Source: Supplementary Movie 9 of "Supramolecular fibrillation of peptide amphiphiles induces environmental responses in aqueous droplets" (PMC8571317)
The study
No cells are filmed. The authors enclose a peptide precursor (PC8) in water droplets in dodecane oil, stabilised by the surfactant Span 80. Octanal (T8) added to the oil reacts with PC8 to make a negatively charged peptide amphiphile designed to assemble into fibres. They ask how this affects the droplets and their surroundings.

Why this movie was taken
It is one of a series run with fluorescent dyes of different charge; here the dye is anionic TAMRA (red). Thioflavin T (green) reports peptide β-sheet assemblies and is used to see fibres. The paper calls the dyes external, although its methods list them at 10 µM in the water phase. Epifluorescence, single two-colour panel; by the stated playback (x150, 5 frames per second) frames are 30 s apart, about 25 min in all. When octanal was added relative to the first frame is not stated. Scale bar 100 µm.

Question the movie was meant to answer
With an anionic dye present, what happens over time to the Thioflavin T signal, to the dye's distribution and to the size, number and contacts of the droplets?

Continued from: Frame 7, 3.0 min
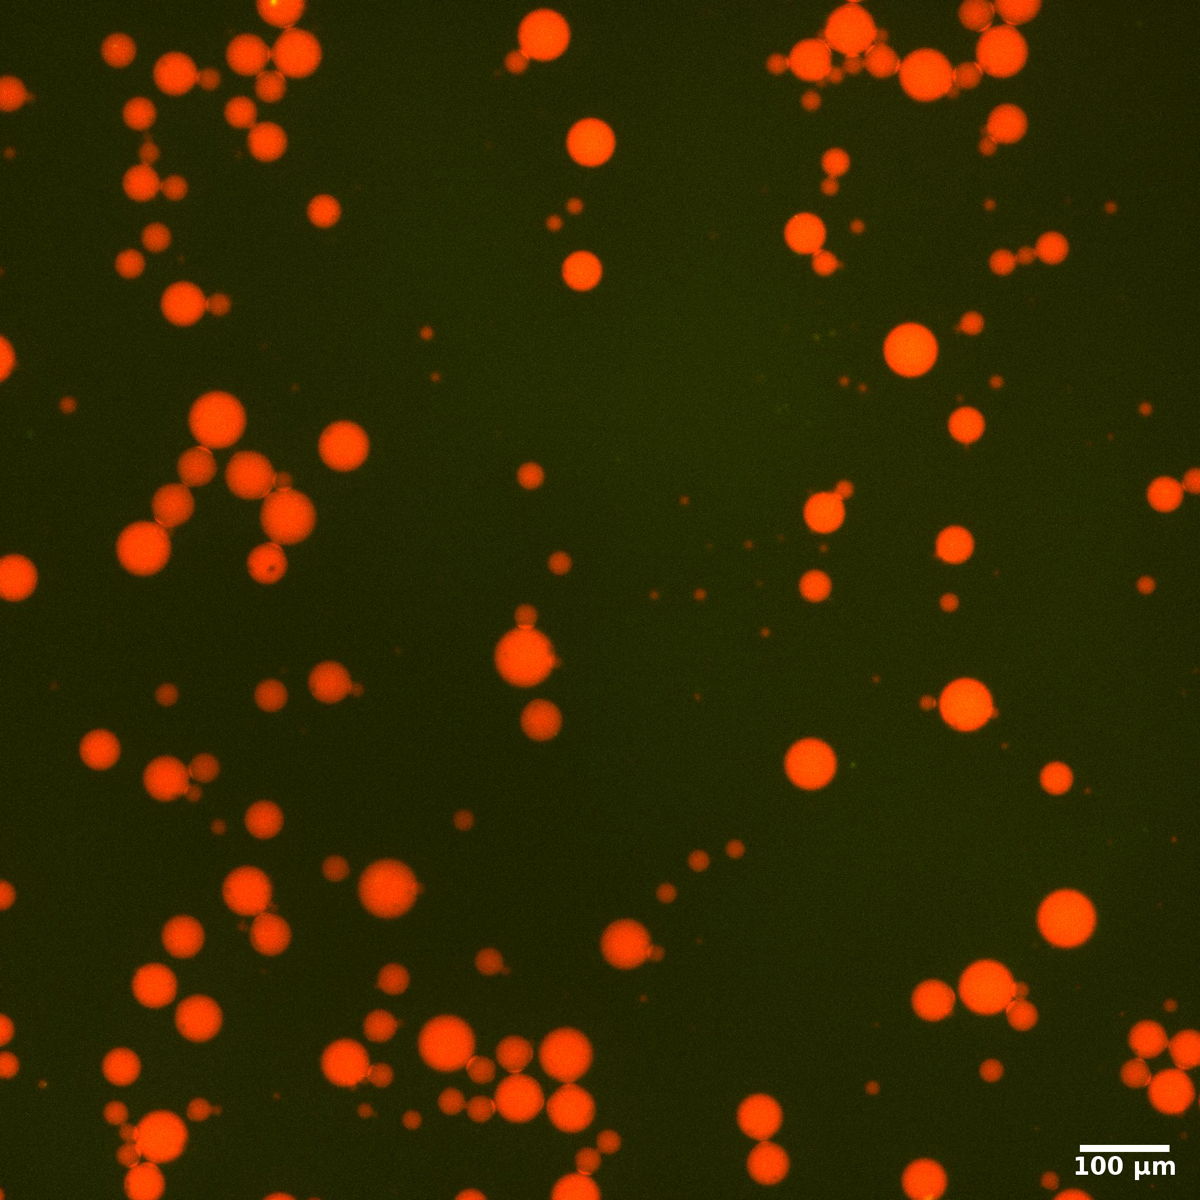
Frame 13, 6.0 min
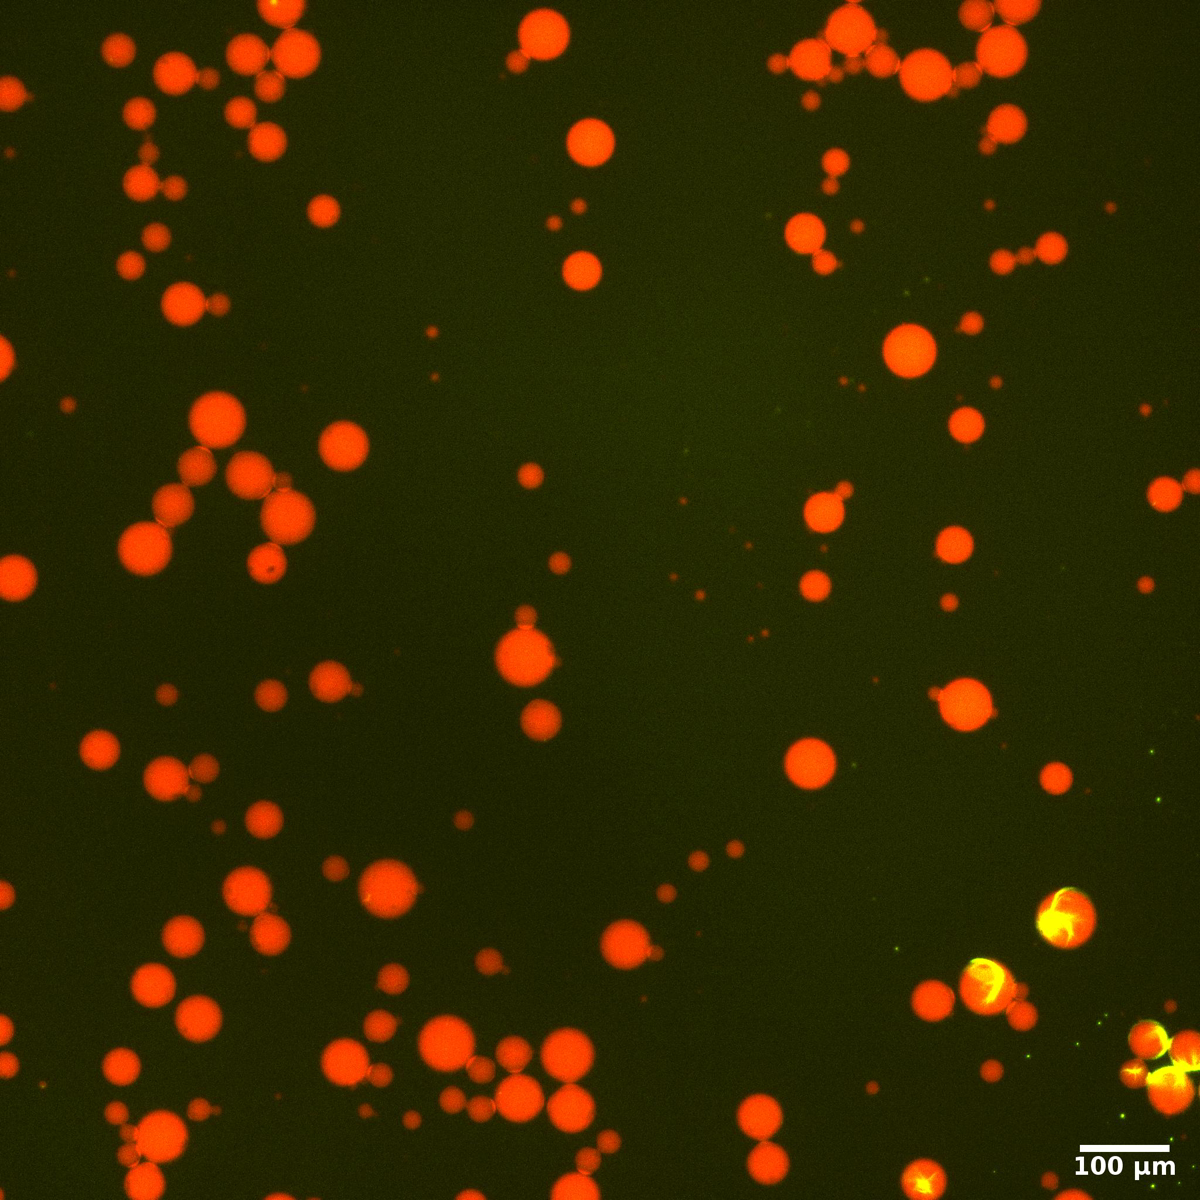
Peptide assembly has now visibly begun, mainly among droplets at one corner of the field. ThT first lights the rim of a large droplet in a touching cluster at 3.5 min, where it meets its neighbour, then the other members by about 4.0 min. It reaches two large droplets roughly 200 µm away at about 4.5 and 5.0 min. This clustered onset suggests octanal arriving unevenly through the oil, and touching droplets may seed each other. Existing aggregates could also help: a droplet at the lower edge turns star-bright from about 4.5 min, having carried a circulating ThT-positive aggregate since the first minute. Yet a large droplet several hundred micrometres from the corner, with specks from the start, only shows a short rod at its rim by 5.0 min, so a seed alone is not enough.

Switching is quick: a rim speck becomes a branched mass within 30 s, and a rim arc folds inward as a hook. Fibres therefore probably nucleate at the interface, where octanal meets PC8, then elongate or detach inward. ThT-positive specks also multiply in the oil nearby, perhaps shed aggregates or tiny droplets.

TAMRA stays in the droplets, though ThT overlap and signal at the recording's ceiling hide any enrichment on fibres. No fusion or clear size change accompanies assembly yet.

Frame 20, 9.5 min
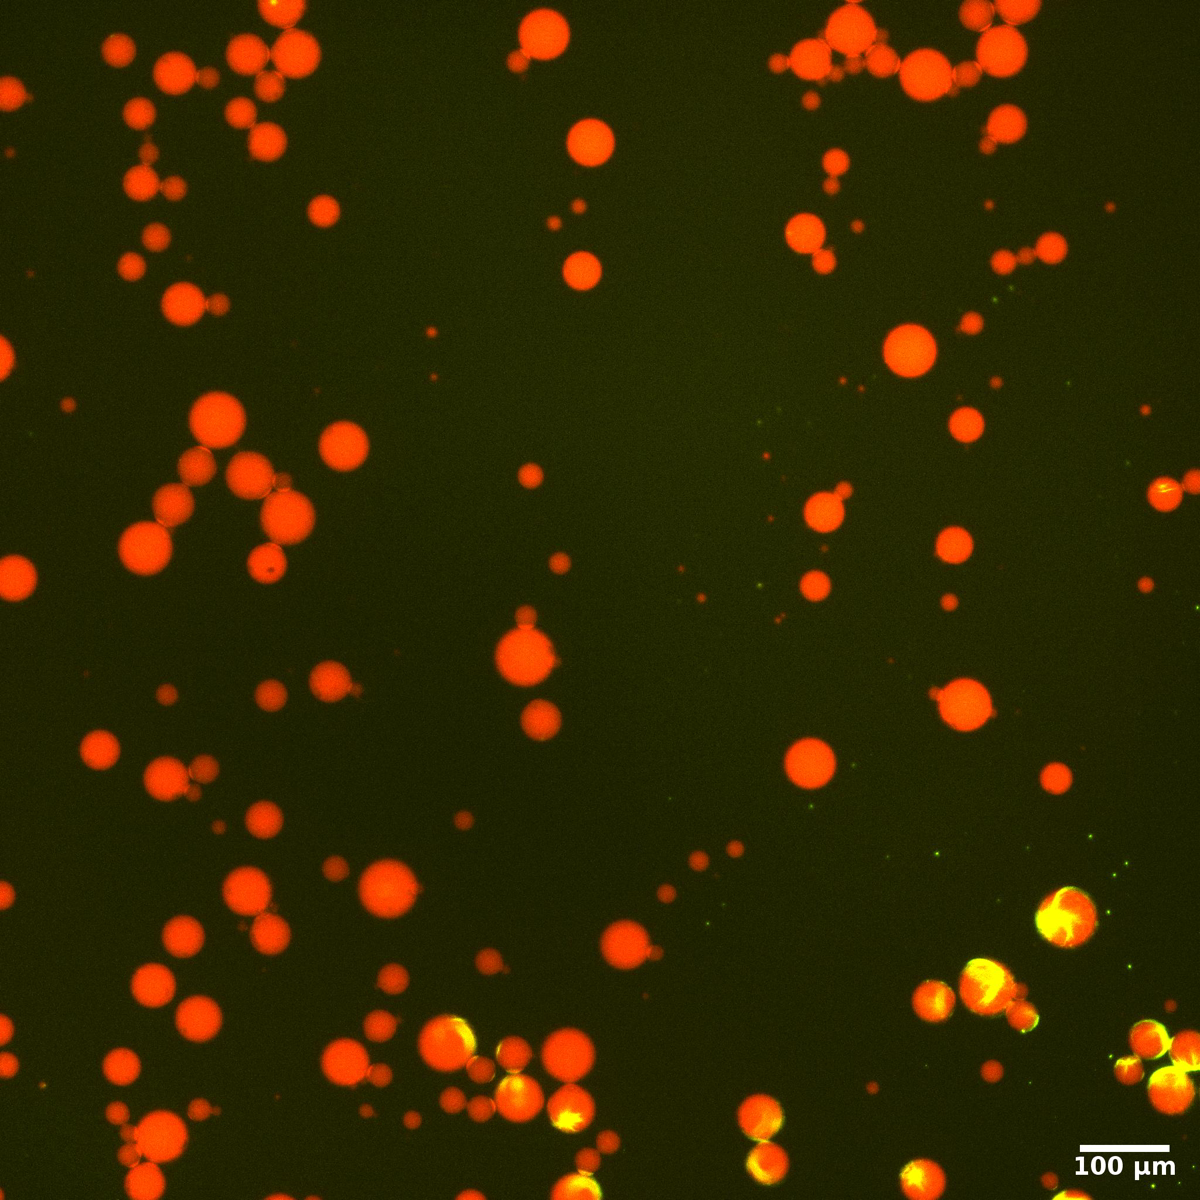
Peptide assembly is spreading from droplet to droplet along the lower edge of the field, while nearly all droplets farther in remain unassembled. ThT rises at the rim of one member of a touching pair by 6.5 min, in a lower-cluster droplet by 7.0 min, in both partners and two more cluster members by 8.0 min. This ordered advance over several hundred micrometres within minutes is compatible with octanal diffusing or drifting from beyond that edge. Local variability persists: one large cluster member stays dark beside lit neighbours, and a speck-bearing droplet at the side of the field, several hundred micrometres from the corner, turns star-bright at about 9.0 min.

A droplet beside the hooked one shows a diffuse internal band at 7.5 min, a rim arc at 8.0-8.5 min and internal signal again by 9.5 min. Its fibre mass, or the whole droplet, is probably turning, so this sequence does not locate nucleation. The hook fills into a broad mass, while the first large branched mass barely changes, perhaps held by gelation or attachment to the interface.

ThT-positive specks become more widespread in the oil. One tiny TAMRA-containing droplet, dim in ThT until 9.0 min, becomes a bright ThT speck at 9.5 min, so at least some specks are small droplets that have assembled. The smallest droplets appear to shrink slightly. No droplet fuses and no TAMRA release is detectable.

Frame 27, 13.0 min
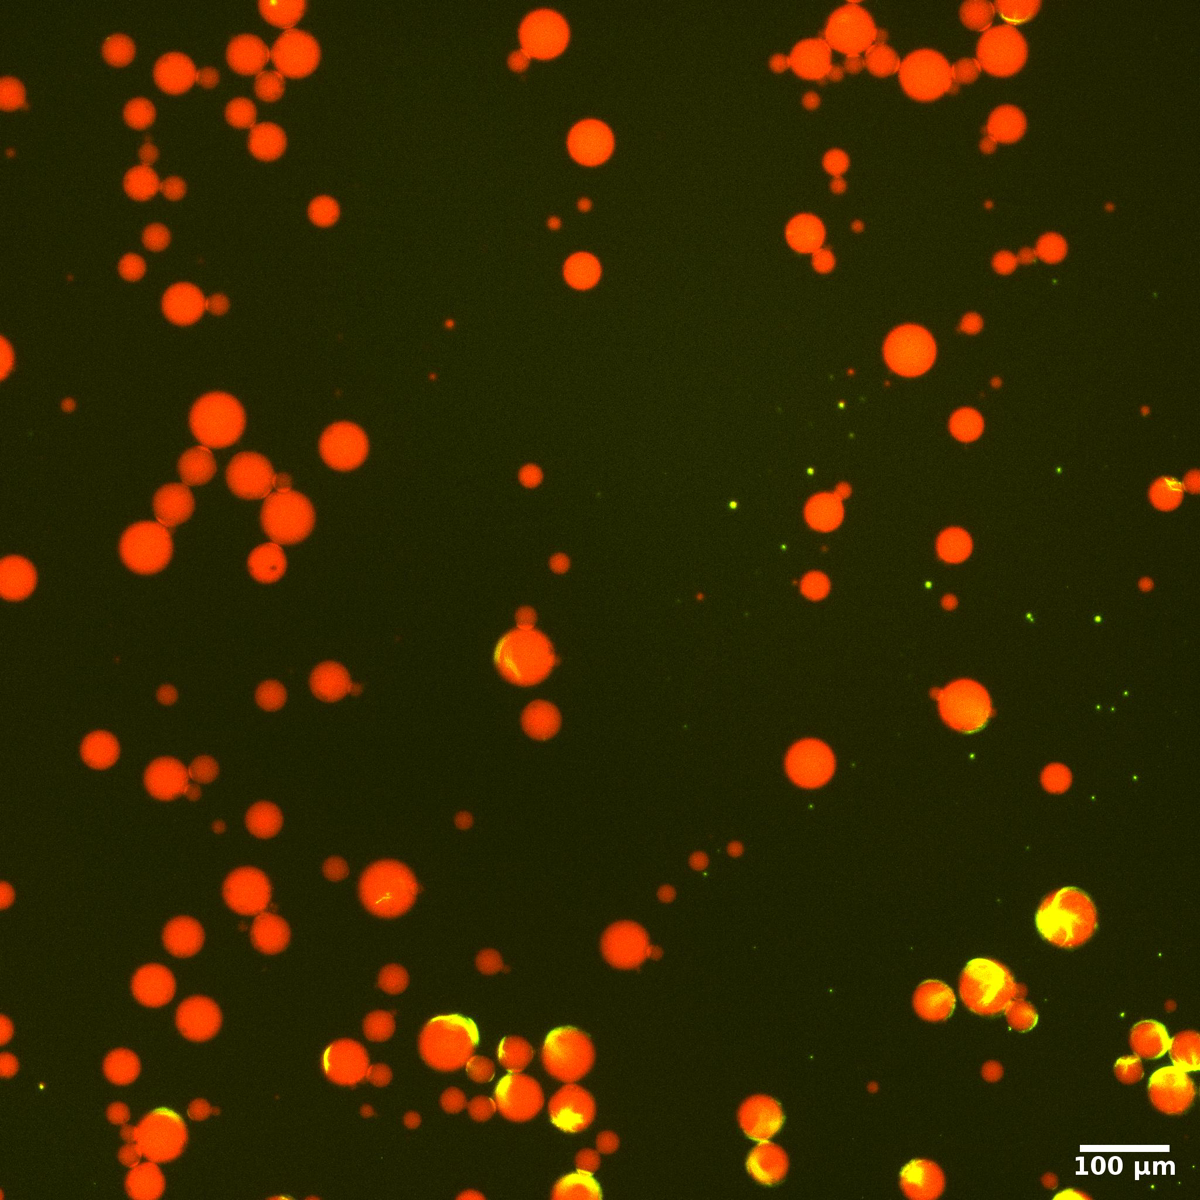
Peptide assembly is reaching droplets farther in, mostly large ones, while many small neighbours stay unlit. The large cluster member that had stayed dark shows diffuse ThT wisps at 10.5 min that gather into a bright cap, so it was delayed, not incapable. Large droplets farther along the lower edge gain caps or rim arcs by 12.0-12.5 min. One at the opposite edge lights by 12.0 min, so a single advancing octanal front is too simple; local supply and chance nucleation probably both matter.

A central droplet forms faint threads by 10.5 min and a sharp V by 11.0 min, which shift and collect as a rim arc by 13.0 min. Assembly thus need not look rim-first, though threads on the upper or lower interface would also look central. The central thread in another large droplet is probably the rod it has carried since about 5 min, now circulating back into focus and growing. Fibres may bundle, then settle against the interface.

Bright ThT-positive specks drift through the oil. Two more tiny TAMRA-containing droplets switch ThT on within 30 s, at about 11.5 and 12.0 min, while drifting about 12 µm per 30 s in a slow flow, so small size does not prevent assembly. Droplets below about 22 µm wide have lost roughly 7-12% of their diameter since 3 min and smaller unlit droplets have brightened in TAMRA, which fits slow water loss. No fusion is evident.

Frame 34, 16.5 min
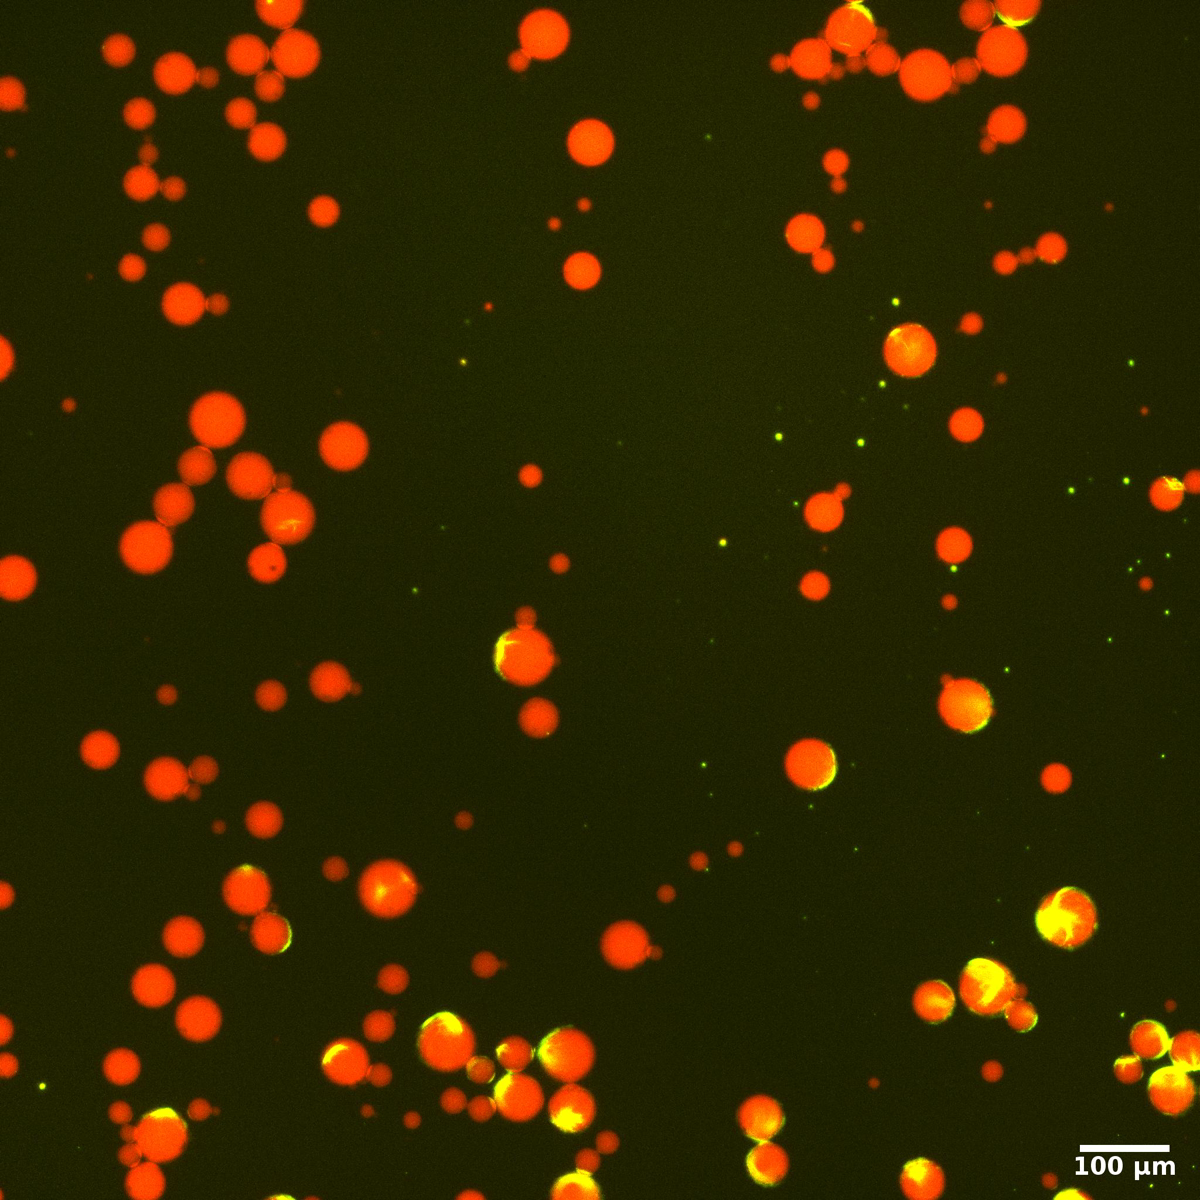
Peptide assembly is still recruiting droplets one at a time, mainly the larger ones, while most small droplets remain unlit. A large member of the upper cluster lights at 13.5 min, two neighbouring droplets toward the lower far side gain rim signal at about 15.0-15.5 min, and a large upper droplet goes from a rim speck at 14.5 min to internal ThT by 16.0 min. The large isolated droplet right of centre switches most cleanly: ThT is absent or barely detectable at 15.5 min, forms a rim arc by 16.0 min and thickens by 16.5 min, which fits assembly at the interface. A member of the inner cluster instead forms a sharp internal band by 15.0 min that becomes fainter wisps by 16.5 min, so both starting patterns persist.

Droplets already lit are reorganising. The central droplet's inner thread joins its rim arc, and a lower-cluster cap shifts inward within 30 s around 14.0 min, probably because fibre masses remain mobile or the droplet rotates.

Two more tiny TAMRA-containing droplets become ThT-bright between 16.0 and 16.5 min. A small satellite swings about 20 µm around a ThT-positive droplet, so assembly has not locked that contact. No fusion or TAMRA release is evident; small droplets continue to shrink slowly, while the largest hold their size. TAMRA near the new rim arc cannot be judged because its signal is at the recording's ceiling.

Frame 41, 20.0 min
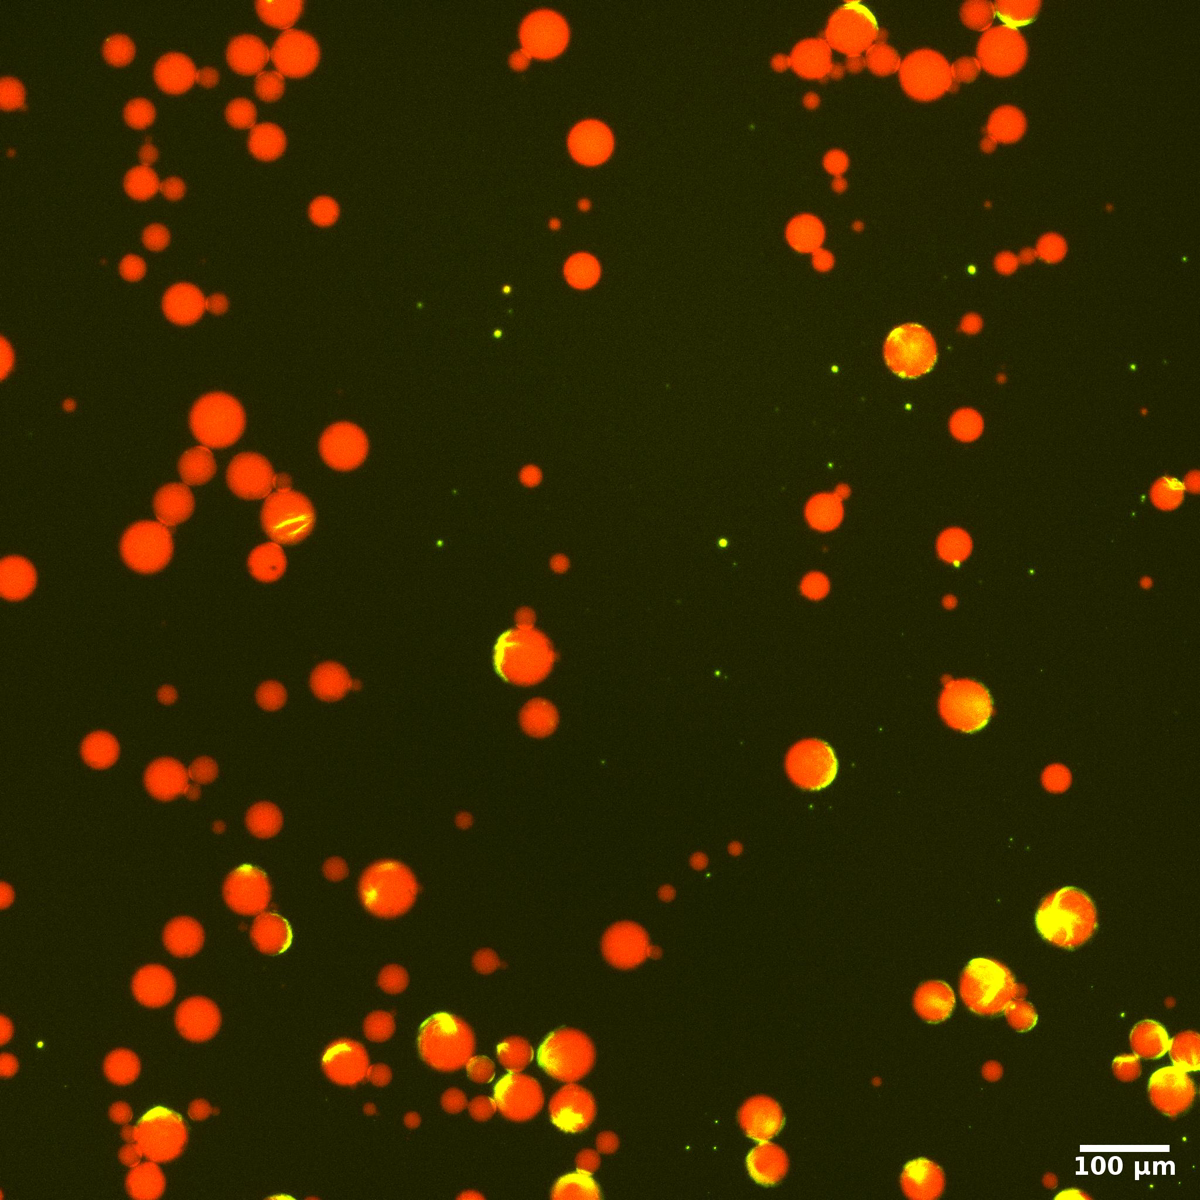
Peptide assembly has shifted from recruiting new droplets to growth and rearrangement within those already lit; I see no clear new ThT-positive large droplet. The upper droplet that began at its rim now has ThT across much of its interior and beads of signal along its edge. The inner-cluster member with faint wisps gains bright parallel bands between 18.0 and 19.0 min, and they persist. They probably are bundling fibres, though a network turning into focus could contribute, and its earlier fading need not mean disassembly. The central droplet's inner mass moves to its rim by about 17.0 min, again suggesting that fibres settle at the interface.

ThT-positive specks keep drifting through the oil, some 70-80 µm in 3.5 min, past droplets that barely move, so slow flow outlasts droplet motion. One reaches an assembled droplet and creeps along its rim; another stays at the edge of a droplet that remains unlit, so contact alone has not triggered assembly there.

Most small droplets remain unlit, perhaps limited by octanal supply or rare nucleation. Those below about 22 µm wide are now roughly 12-20% narrower than at 3 min, whereas the largest are unchanged, so water is probably leaving small droplets fastest. TAMRA stays inside, without evident fusion.

